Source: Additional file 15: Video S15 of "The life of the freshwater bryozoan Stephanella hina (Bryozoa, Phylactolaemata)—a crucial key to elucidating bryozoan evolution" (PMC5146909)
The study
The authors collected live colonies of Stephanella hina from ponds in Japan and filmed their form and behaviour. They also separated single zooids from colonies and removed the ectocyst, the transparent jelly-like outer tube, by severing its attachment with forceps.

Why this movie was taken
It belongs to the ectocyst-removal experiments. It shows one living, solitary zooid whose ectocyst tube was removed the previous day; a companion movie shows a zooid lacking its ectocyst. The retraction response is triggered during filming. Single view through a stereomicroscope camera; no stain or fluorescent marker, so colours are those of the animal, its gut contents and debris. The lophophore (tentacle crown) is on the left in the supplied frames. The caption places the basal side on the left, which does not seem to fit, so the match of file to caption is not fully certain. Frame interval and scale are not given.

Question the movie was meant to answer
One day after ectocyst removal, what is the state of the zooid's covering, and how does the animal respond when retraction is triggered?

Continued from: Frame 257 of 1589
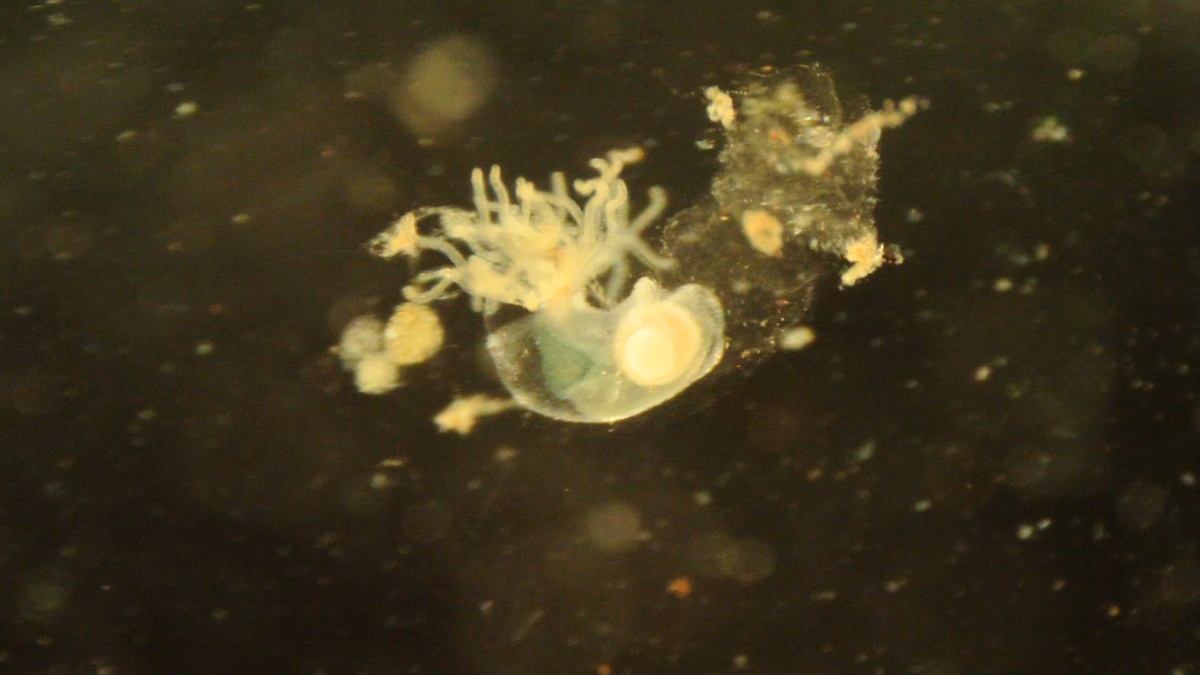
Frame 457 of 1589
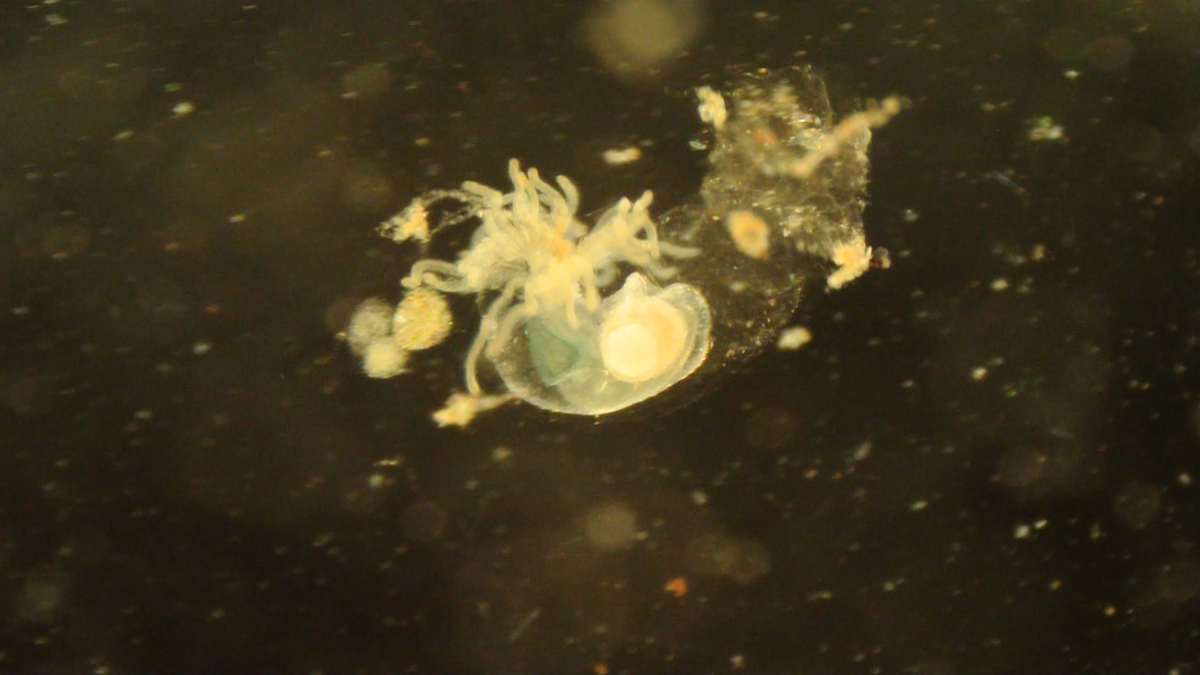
The zooid is loosening its tentacle crown, but the rest of its body remains partly retracted. Hooked, clumped tentacles near the base straighten and separate, while on the distal side one tentacle unfolds back over the trunk wall and a second follows it. Shorter-looking ones come to droop over the neck. The staggered, directed bending suggests muscle activity or relaxation in single tentacles, since the nearby debris moves little. The crown now forms two groups, perhaps the two arms of a horseshoe-shaped lophophore, although tilt could produce the same look. It is not the orderly feeding fan seen at the start.

The trunk stays C-shaped and, if anything, shortens slightly, with the greenish gut a little nearer the round body. Tentacle spreading is therefore not driven by re-extension of the trunk; retractor tension or jamming probably persists.

The wall peak also persists. The film shifts with the base while adjacent debris barely moves, which modestly supports a tether, but it still does not brace the trunk.

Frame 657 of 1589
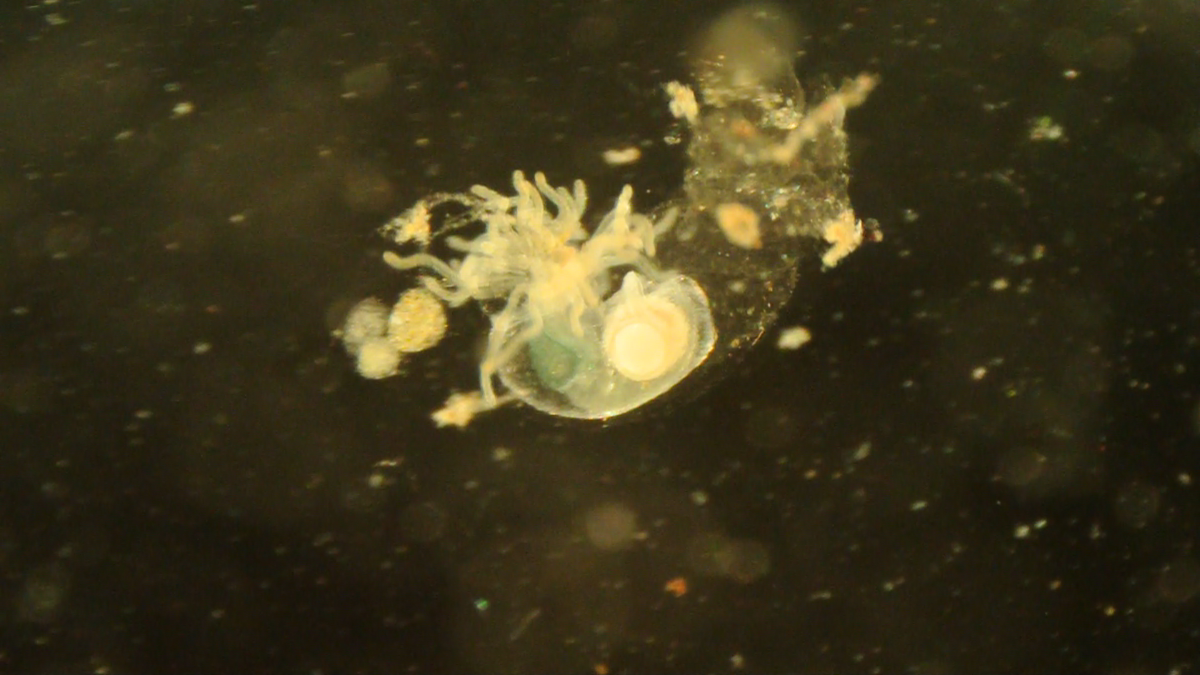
The zooid remains stalled partway through retraction, and its visible activity is largely confined to the tentacles. After little movement for most of the interval, two tentacles on opposite sides of the crown reposition near its end. A hooked one beside the debris unfolds outward, while one overlying the loose film bends up toward the crown. Opposite movements in separate tentacles fit local muscle control better than a shared current, and show that failed withdrawal has not left them immobile.

The trunk keeps its C-shape, with the greenish gut drawn in and the wall peak still present. The basal wall extends very slightly, too little to count as re-extension, so sustained retractor tension and mechanical jamming both remain possible.

The film's far end swings gradually toward the crown while its edge beside the base shifts little, supporting a flexible tether. Slow water probably moves it. It still fails to brace the trunk, and its age remains unresolved.

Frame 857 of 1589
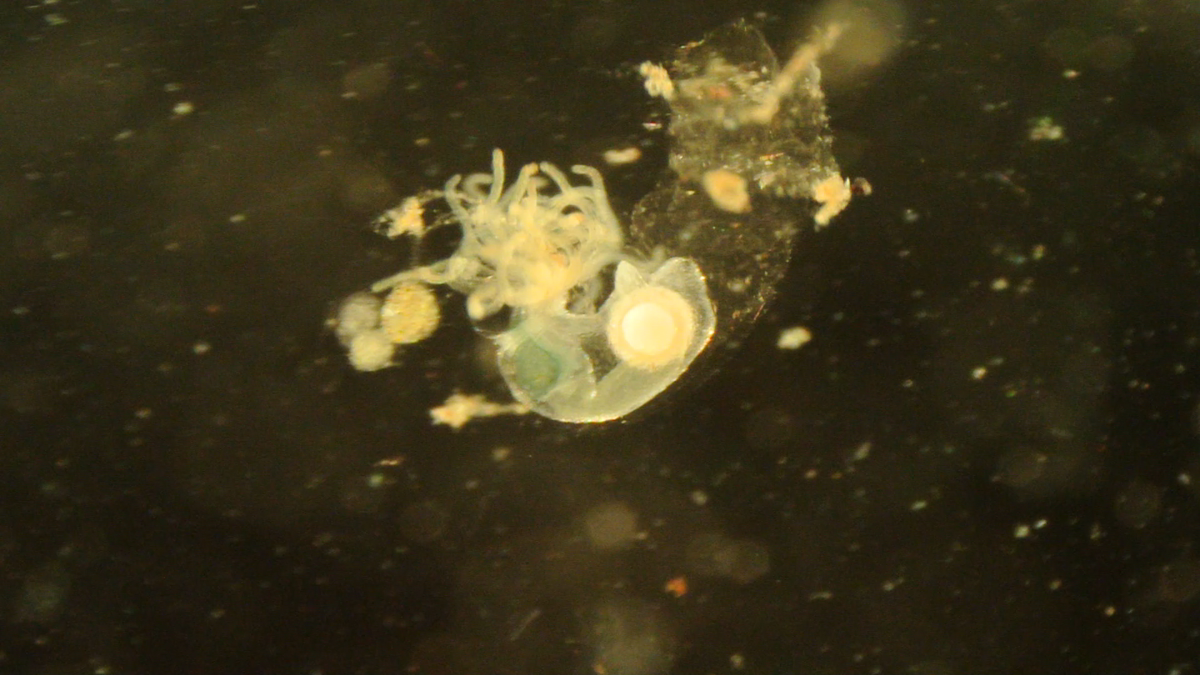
The zooid is starting to ease its partial retraction: after its long tightening and standstill, the gut now moves steadily outward. The greenish segment moves away from the round body by about a fifth, toward the distal wall, taking up much of the clear coelom there, and a gap opens on its basal side. The trunk stays C-shaped, so this is mostly internal movement, probably from retractor relaxation or redistributed coelomic fluid. Complete jamming now looks less likely, but the neck has not clearly re-extended.

The tentacles draped over the neck and distal trunk lift away, the farthest withdrawing late in the interval and leaving its debris behind. The crown closes into a rounder cluster with many tips arched inward, which fits active flexion. This exposes the lophophore's junction with the trunk, still outside the body, and uncovers a clear, thin-walled rounded bulge beside it. The bulge may be neck wall distended by coelomic fluid or a slack fold of it.

The wall peak persists beside a deeper-looking notch, so the basal wall remains locally pulled or slack. The film continues to pivot beside the base as a loose sleeve.

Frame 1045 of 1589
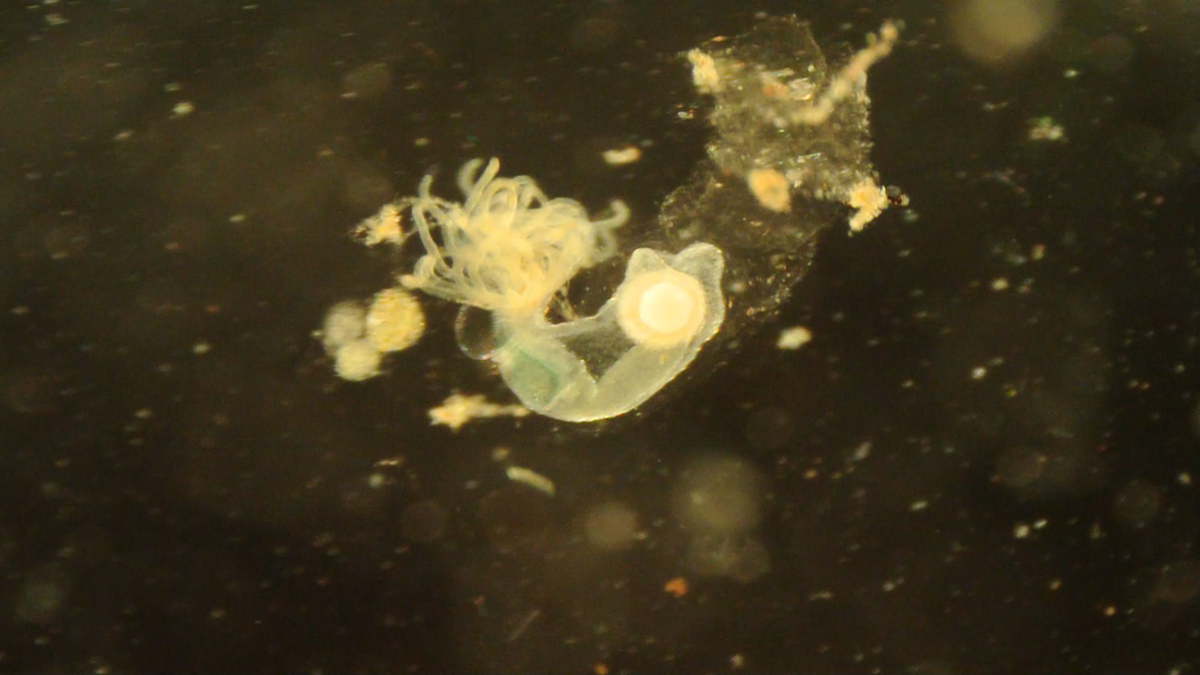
The zooid is beginning to uncurl, consistent with gradual recovery from its partial retraction. The basal end and crown swing apart around the trunk's bend, slowly at first and more clearly late in the interval, opening the C into a wider curve. The greenish gut and round body also separate further. Retractor relaxation, with body-wall muscles restoring some coelomic pressure, probably drives this, which makes permanent jamming less likely still. The basal wall peaks become blunter, and a clear, rounded bulge is more obvious beside the lophophore base. Both could be wall refilling with fluid, though the basal notch persists and eversion is far from restored.

The tentacles have not resumed feeding: most stay curled, while one near the round body lifts clear and holds a hooked tip.

The film now swings away from the crown with the base while a nearby settled particle stays still. Its movement opposite to the crown supports a basal tether over uniform drift, but does not reveal its age.

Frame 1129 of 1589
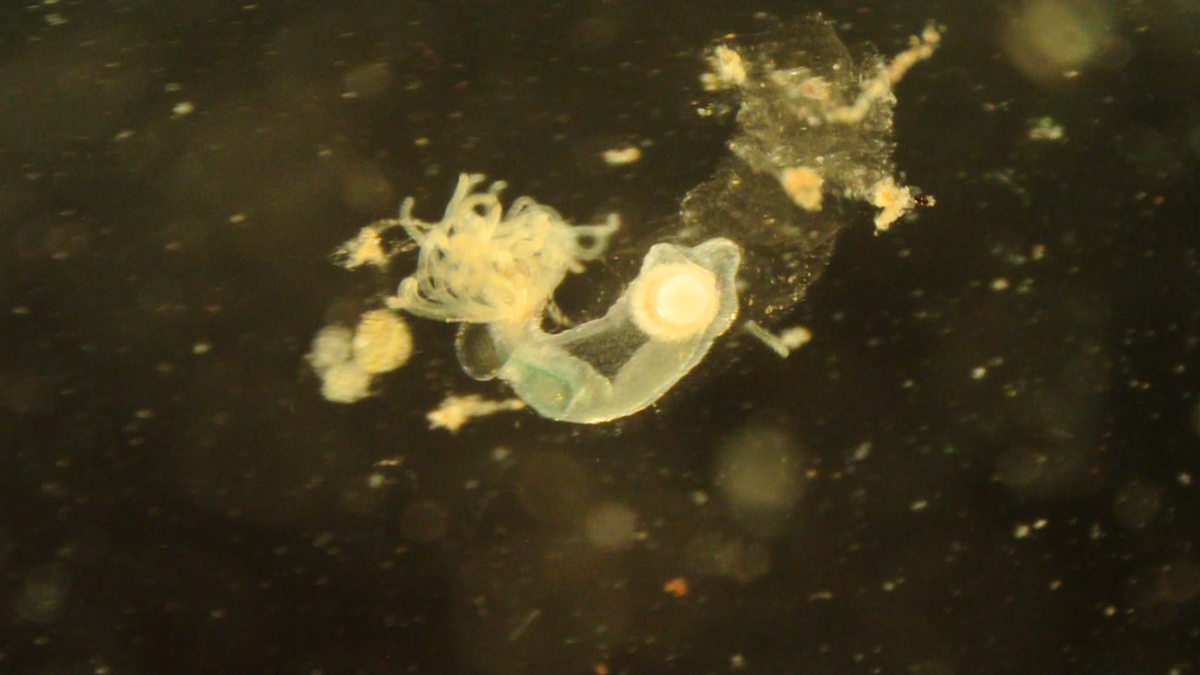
The zooid continues its slow recovery, opening its C-shaped trunk a little further as the gut and round body move apart. The crown end and basal end shift in opposite directions, so uniform drift cannot explain the change. Retractor relaxation with partial refilling by coelomic fluid remains the likeliest cause. The notch in the basal wall becomes shallower but does not disappear, and the rounded bulge beside the lophophore base persists, so the coelom has not yet restored normal eversion.

The tentacles stay curled, with only small adjustments such as a tighter hook on the side facing the round body. A rod-like object, probably a small motile organism, travels past the trunk and emerges beyond the base while settled particles stay still. The zooid shows no new withdrawal, though the object may have passed at another depth.

The film again moves outward with the base, but suspended particles drift the same way, so the tether evidence from the last interval is weaker than I suggested.

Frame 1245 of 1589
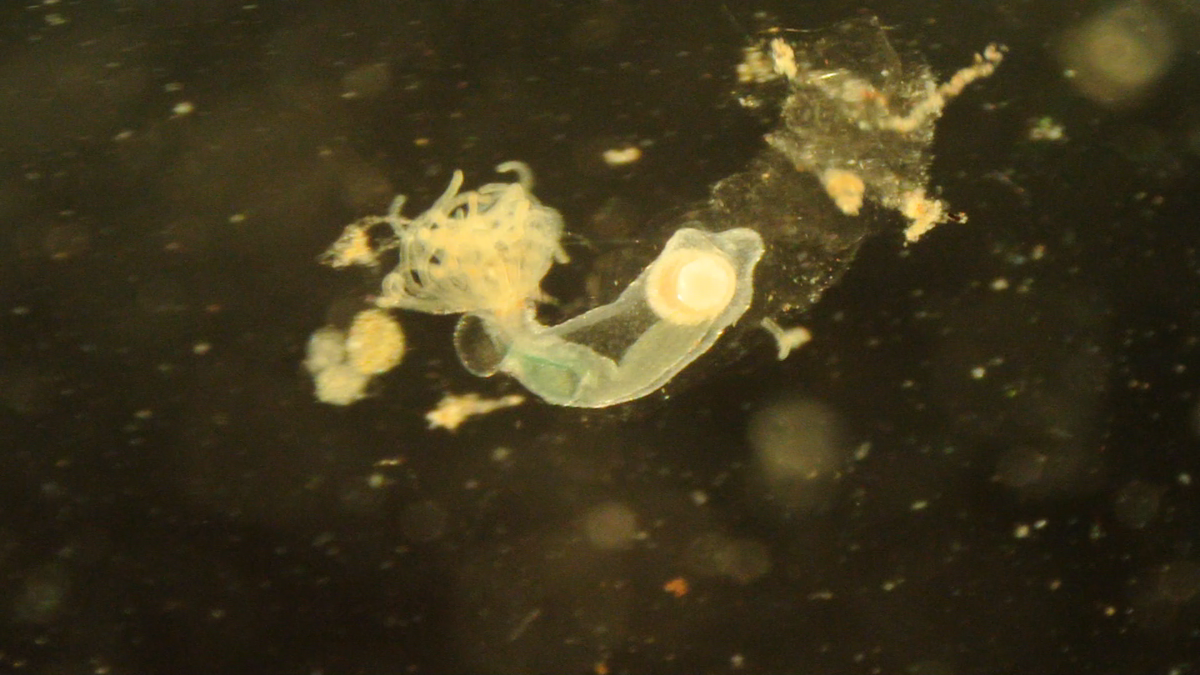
The zooid keeps slowly recovering by uncurling and lengthening together: its basal end swings away from the crown, the C opens into a shallower curve, and the greenish gut segment moves about a tenth farther from the round body, at nearly the same pace as before. Easing retractor tension and body-wall muscle tone probably drive both, although opening the curve and tilting the round body would by themselves add some of the distance. The basal notch is shallower but still present, and the bulge beside the lophophore base persists, so full coelomic pressure has not returned.

The tentacles that reached toward the round body curl up and fold back into the crown early on. This separate movement again fits active flexion, and the tight cluster is still not a feeding fan.

The rod-like object did not simply pass by, as I suggested: it repeatedly appears and disappears between the basal wall and one debris clump, so it is probably a small animal moving back and forth there. No new withdrawal follows.

The film's debris-laden part moves farther outward than the base, as do suspended particles, suggesting drift on a slack tether.

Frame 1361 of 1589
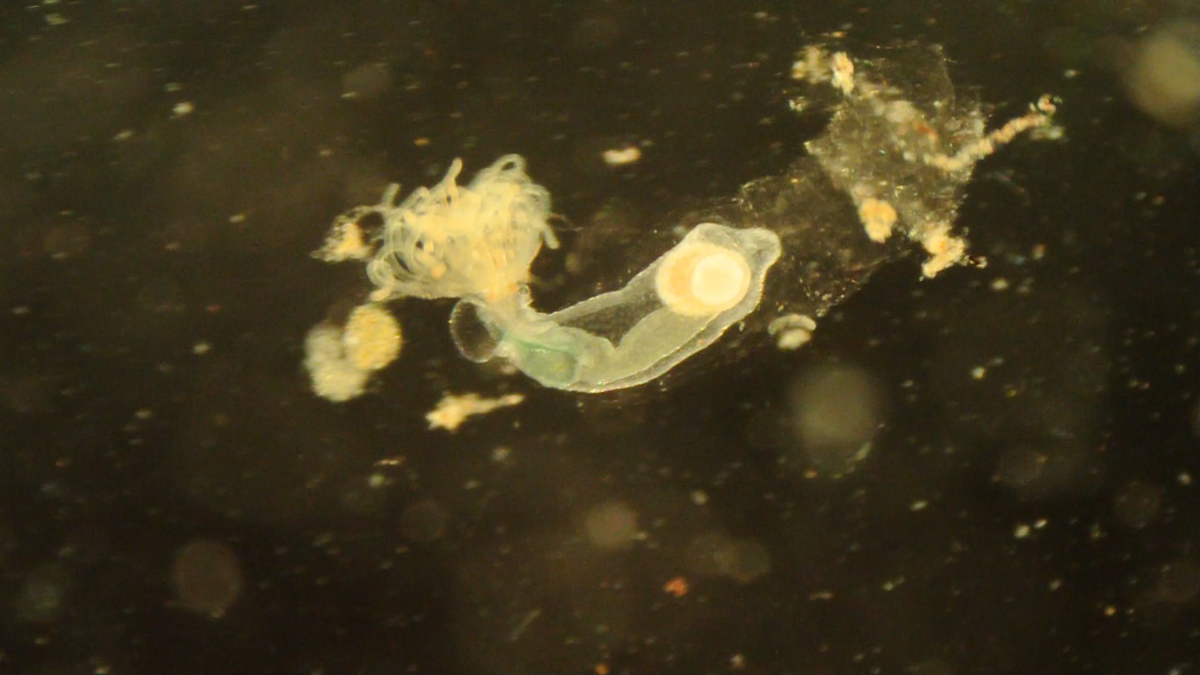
The zooid continues its slow, incomplete recovery. The C-shaped trunk flattens further as the basal end swings away from the crown, and the greenish gut and round body separate slightly. Easing retractor tension and gradual coelomic refilling still explain this best. However, the bright centre of the round body now sits closer to its basal rim, so the body or the whole trunk has probably tilted, and some of the apparent opening may be rotation. The basal notch is shallow but persists, as does the bulge beside the lophophore base, and the tentacles draw into a slightly tighter cluster. The animal has neither re-everted its neck nor resumed its feeding fan.

The small object beside the base arches, straightens and hooks around the debris clump, so it is a flexible, probably worm-like animal rather than the rigid rod I implied. Its activity triggers no visible withdrawal.

The film again moves outward farther than the base, alongside suspended particles, so drift remains likely and its origin unresolved.

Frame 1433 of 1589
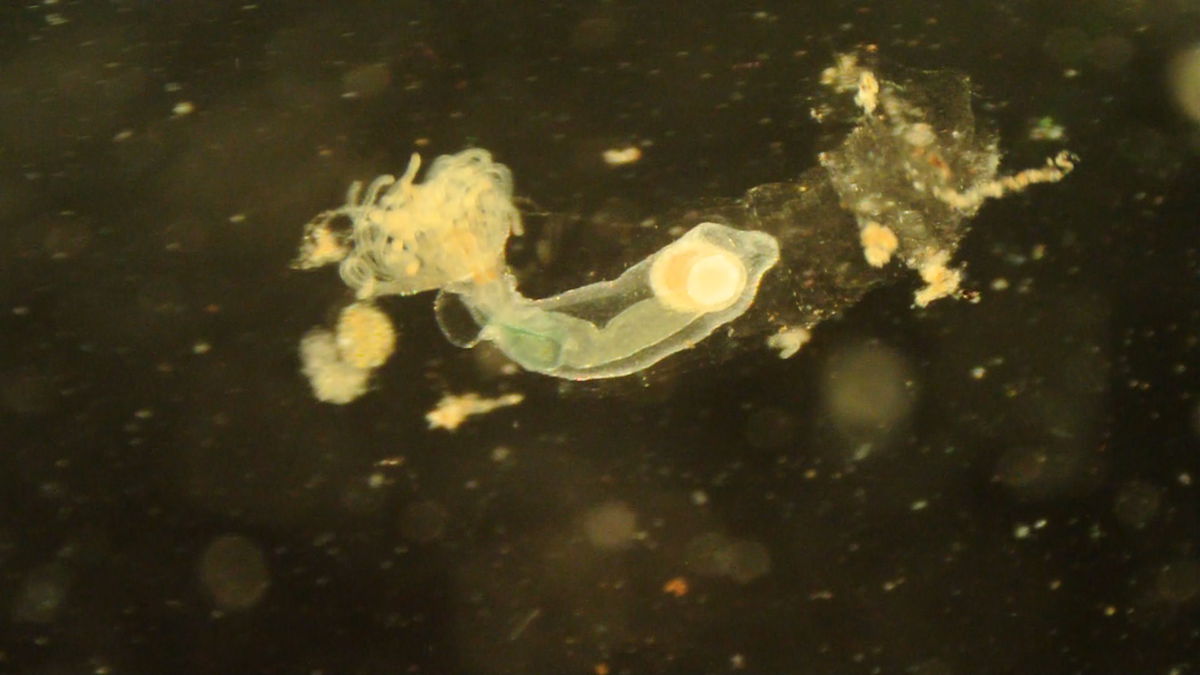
The zooid keeps straightening, and now the crown end does most of the moving. After little change for more than half the interval, the lophophore base, bulge and greenish gut segment swing outward while the basal end moves much less, and the trunk's bend becomes shallower. The gap between gut and round body stays nearly the same, so this is unbending rather than further lengthening of the trunk. The crown moves relative to the base, so whole-body drift alone cannot explain it. Easing retractors and body-wall pressure on the coelom probably drive it. The tentacles stay clustered and carry their stuck debris along, so recovery of posture precedes any return to feeding.

The worm-like animal repeatedly extends toward the zooid's base, then arches or shortens, with one end remaining at the debris clump. It is probably anchored there, and its closeness still triggers no withdrawal.

The film's far end swings closer to the trunk's axis while a blurred suspended particle moves in a different direction. At different depths, currents may differ, but this favours pivoting on a basal tether over the simple shared drift I suggested.

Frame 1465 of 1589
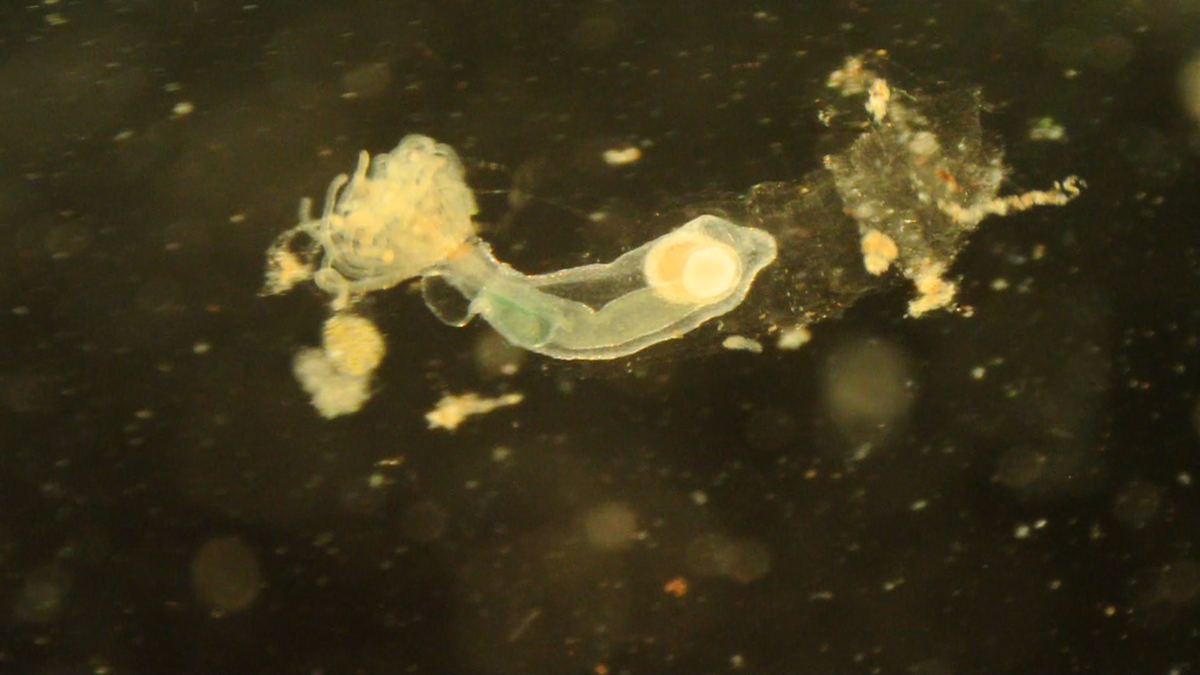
The zooid is now lengthening its neck, the clearest step yet toward re-eversion. Its lophophore base moves steadily away from the greenish gut segment, exposing more of the pale stalk between them, while the round body barely shifts. The trunk's bend also becomes shallower. Nearby settled debris stays in place, so the crown is not simply drifting. Easing retractors, with body-wall muscles pressurising the coelom, probably push the neck outward, although some of the gain could be straightening or tilt. The clear bulge beside the neck persists, so the wall has not regained its starting shape.

The tentacles ride along as a compact cluster, a few standing free at its edge and debris still stuck to them. Feeding has not resumed.

The worm-like animal arches, then separates from the debris clump and moves toward the trunk, so my view that it was anchored was wrong. Its approach triggers no withdrawal. The film hardly changes, so it adds nothing about its tether or age.

